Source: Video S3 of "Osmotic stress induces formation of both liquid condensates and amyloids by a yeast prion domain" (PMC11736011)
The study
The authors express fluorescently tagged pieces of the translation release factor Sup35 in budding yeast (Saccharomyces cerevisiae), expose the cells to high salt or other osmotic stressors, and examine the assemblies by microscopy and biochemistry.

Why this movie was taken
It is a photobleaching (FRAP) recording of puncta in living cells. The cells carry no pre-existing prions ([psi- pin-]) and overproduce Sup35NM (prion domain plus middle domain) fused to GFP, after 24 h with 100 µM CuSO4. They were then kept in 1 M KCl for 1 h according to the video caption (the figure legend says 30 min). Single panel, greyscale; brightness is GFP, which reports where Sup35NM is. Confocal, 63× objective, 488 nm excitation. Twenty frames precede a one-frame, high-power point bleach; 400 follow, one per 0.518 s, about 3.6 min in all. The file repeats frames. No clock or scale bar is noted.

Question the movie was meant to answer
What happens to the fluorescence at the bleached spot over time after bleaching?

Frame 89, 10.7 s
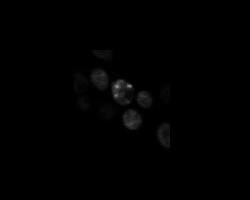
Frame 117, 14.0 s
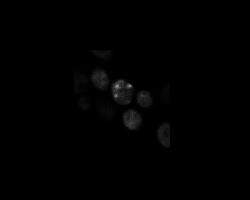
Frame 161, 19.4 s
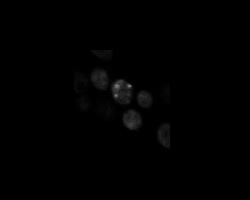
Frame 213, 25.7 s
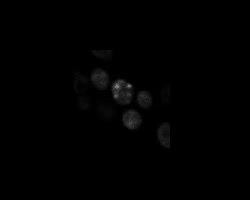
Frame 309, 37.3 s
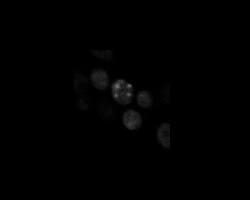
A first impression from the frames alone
Locally fast but globally slow spread of bleached Sup35NM, as if the cytoplasm were divided or carried a slowly moving pool. Seen: right after the pulse the darkest zone surrounds the bleached site. Within a few seconds the central and basal cytoplasm looks uniformly dim, while the far-side band stays bright and evens out only after more than two minutes (about 160 s in the notes). Simple diffusion in a cell a few micrometres wide is not expected to look fast over half the cell and then stall. Inference: an organelle may split the cytoplasm in this plane, or the far-side band may hold Sup35NM in small unresolved clusters, or general salt crowding may slow everything. The notes consider crowding and clusters but not a geometric barrier. A barrier would produce a step that stays in one place; slow diffusion would produce a smooth gradient that flattens.

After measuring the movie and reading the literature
Salt-stressed yeast cytoplasm mixes a prion protein slowly
In the one salt-stressed yeast cell that could be measured, the darkness from a bleached spot spread as a smooth gradient over minutes, so the Sup35 fragment outside the visible droplets moves slowly and no sealed internal wall is needed.

This rests on one cell and one bleach. The controls that would name a cause (inert GFP, salt-free cytoplasm, a cell without puncta, an organelle marker) do not exist in the paper's movies, and the two other FRAP movies have cytoplasm too dim and codec-blocked to measure.

The first reader saw bleached Sup35NM spread quickly over half of a salt-stressed cell, then stall, and proposed a divided cytoplasm or a slow pool. I rebuilt the 421 original frames, masked the puncta, corrected for acquisition bleaching with three neighbours and followed fluorescence relative to pre-bleach.

The slow part is real. The gap between far and bleached halves is 0.31 just after the pulse, 0.24 at 19 s, 0.13 at 51 s and 0.04 at 176 s. The two-speed part is not: the bleached half stays graded for tens of seconds, and the far band was already bright before the bleach.

One diffusion coefficient on the real outline, 0.72 px2/s (0.56-1.05), follows the loss of contrast for the first 50 s; later the contrast lingers above the model (0.19 vs 0.10 at 176 s). Fast mixing either side of a tight wall fails badly. Adding 20% immobile material improves the fit by 31%, a leaky line by 20%, a slower bleached side by about as much; the first two exceed simulated noise. So a weak obstacle is not excluded, and haze from the partly refilled punctum could mimic either term.

Scaled by the figure's bar, the coefficient is about 0.03 um2/s (inferred). The nearest known result is half-cell bleaching of NM-GFP without salt, even within about 6 s. Salt slows yeast Hog1 about 25-fold. Crowding, with or without self-association of Sup35NM, is a likely but untested cause; S4, whose caption names no salt, would speak against salt alone if its dim cytoplasm could be trusted.

The paper plots only the bleached spot, reads it as condensate fluidity, and mentions crowding only as a cause of condensation. In this cell the pulse removed about a quarter of the fluorescence, and the nearest unbleached assembly dimmed before the distant ones. That makes supply from the cytoplasm a plausible limit on recovery, as theory allows, but I did not test it. What remains is a single new example of salt-slowed diffusion and a caution for reading the FRAP curves.

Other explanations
1) Sealed or strong barrier with fast mixing on each side: about 3%. Tested and failed: chi2 3655-5686 vs 887.
2) Partial obstacle (organelle edge) on top of slow diffusion: about 25% as a contributor. A 5-fold less permeable line at x~125 improves the fit 20%, beyond the null; this counts for the first reader's geometric idea in weak form. It still needs D~0.8 px2/s on both sides, does worse than an immobile share, and lies next to a possible codec block edge and the bleached punctum's haze. No organelle marker to test it.
3) Slower diffusion on the bleached side: chi2 460 vs 564; not separable from 2 or from an immobile share.
4) Mixture with a fast pool (>=5 px2/s): best fit only ~10% fast, 546 vs 564.
5) Haze of the incompletely refilled punctum mimicking the immobile share: 30-40%; cannot explain the far-side loss.
6) Codec persistence: unlikely in S3, where apart from the bleach no frame jumps of keyframe kind stand out; not excluded for fine structure; it disables S4/S5.
7) GFP photoswitching or out-of-plane exchange: can account for at most the ~5% rise of the whole-cell signal.
8) A sick or unusual cell: untestable with n = 1.

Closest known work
Nearest: PMC10526957 (opened): half-cell bleaching of NM-GFP in yeast; halves exchange within about 6 s, alike in glucose and after energy depletion. Same protein and kind of test; no salt, no puncta, far faster. What is left as new is only that in 1 M KCl, in one punctate cell, the non-punctate Sup35NM took minutes.
PMC3835318 (opened): yeast Hog1 diffusion by FCS ~5-fold slower at 0.4 M, ~25-fold at 0.8 M NaCl. Same kind of cause, different protein, 2.5 min of stress, no map.
PMC4811765 (opened): yeast chromatin and mRNPs confined by NaCl.
PMC10363123 (opened): eGFP fivefold slower in hyperosmotic N2a cells.
PMC6679407 (opened): reversible foci in 1 M KCl yeast including the Sup35 prion domain in [PSI+]; no Sup35 diffusion value in the passages read.
PMC13645380 (opened): theory that condensate FRAP can be limited by dilute-phase diffusion; not on Sup35 in the passages read.
PMC13566377 (opened): later Sup35 deletion paper; FRAP only cited in the passage found.

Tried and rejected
Barrier scan, two-region D, immobile share, fast+slow pools. First barrier and two-pool optimisations stuck at starting values and were redone on a grid. Window-by-window D ranged 0.32-0.87 px2/s up to ~51 s and collapsed to 0.007 afterwards; it does not show a constant D at late times, and was not relied on because remaining contrast is small. Tanh edge fits were poorly constrained; the x-profile does not give a clean widening, and the distance profile after 51 s keeps a small narrow step near 8 px, which is the same feature that favours an immobile share or weak obstacle. S4 and S5 tried as repeat and control and set aside.

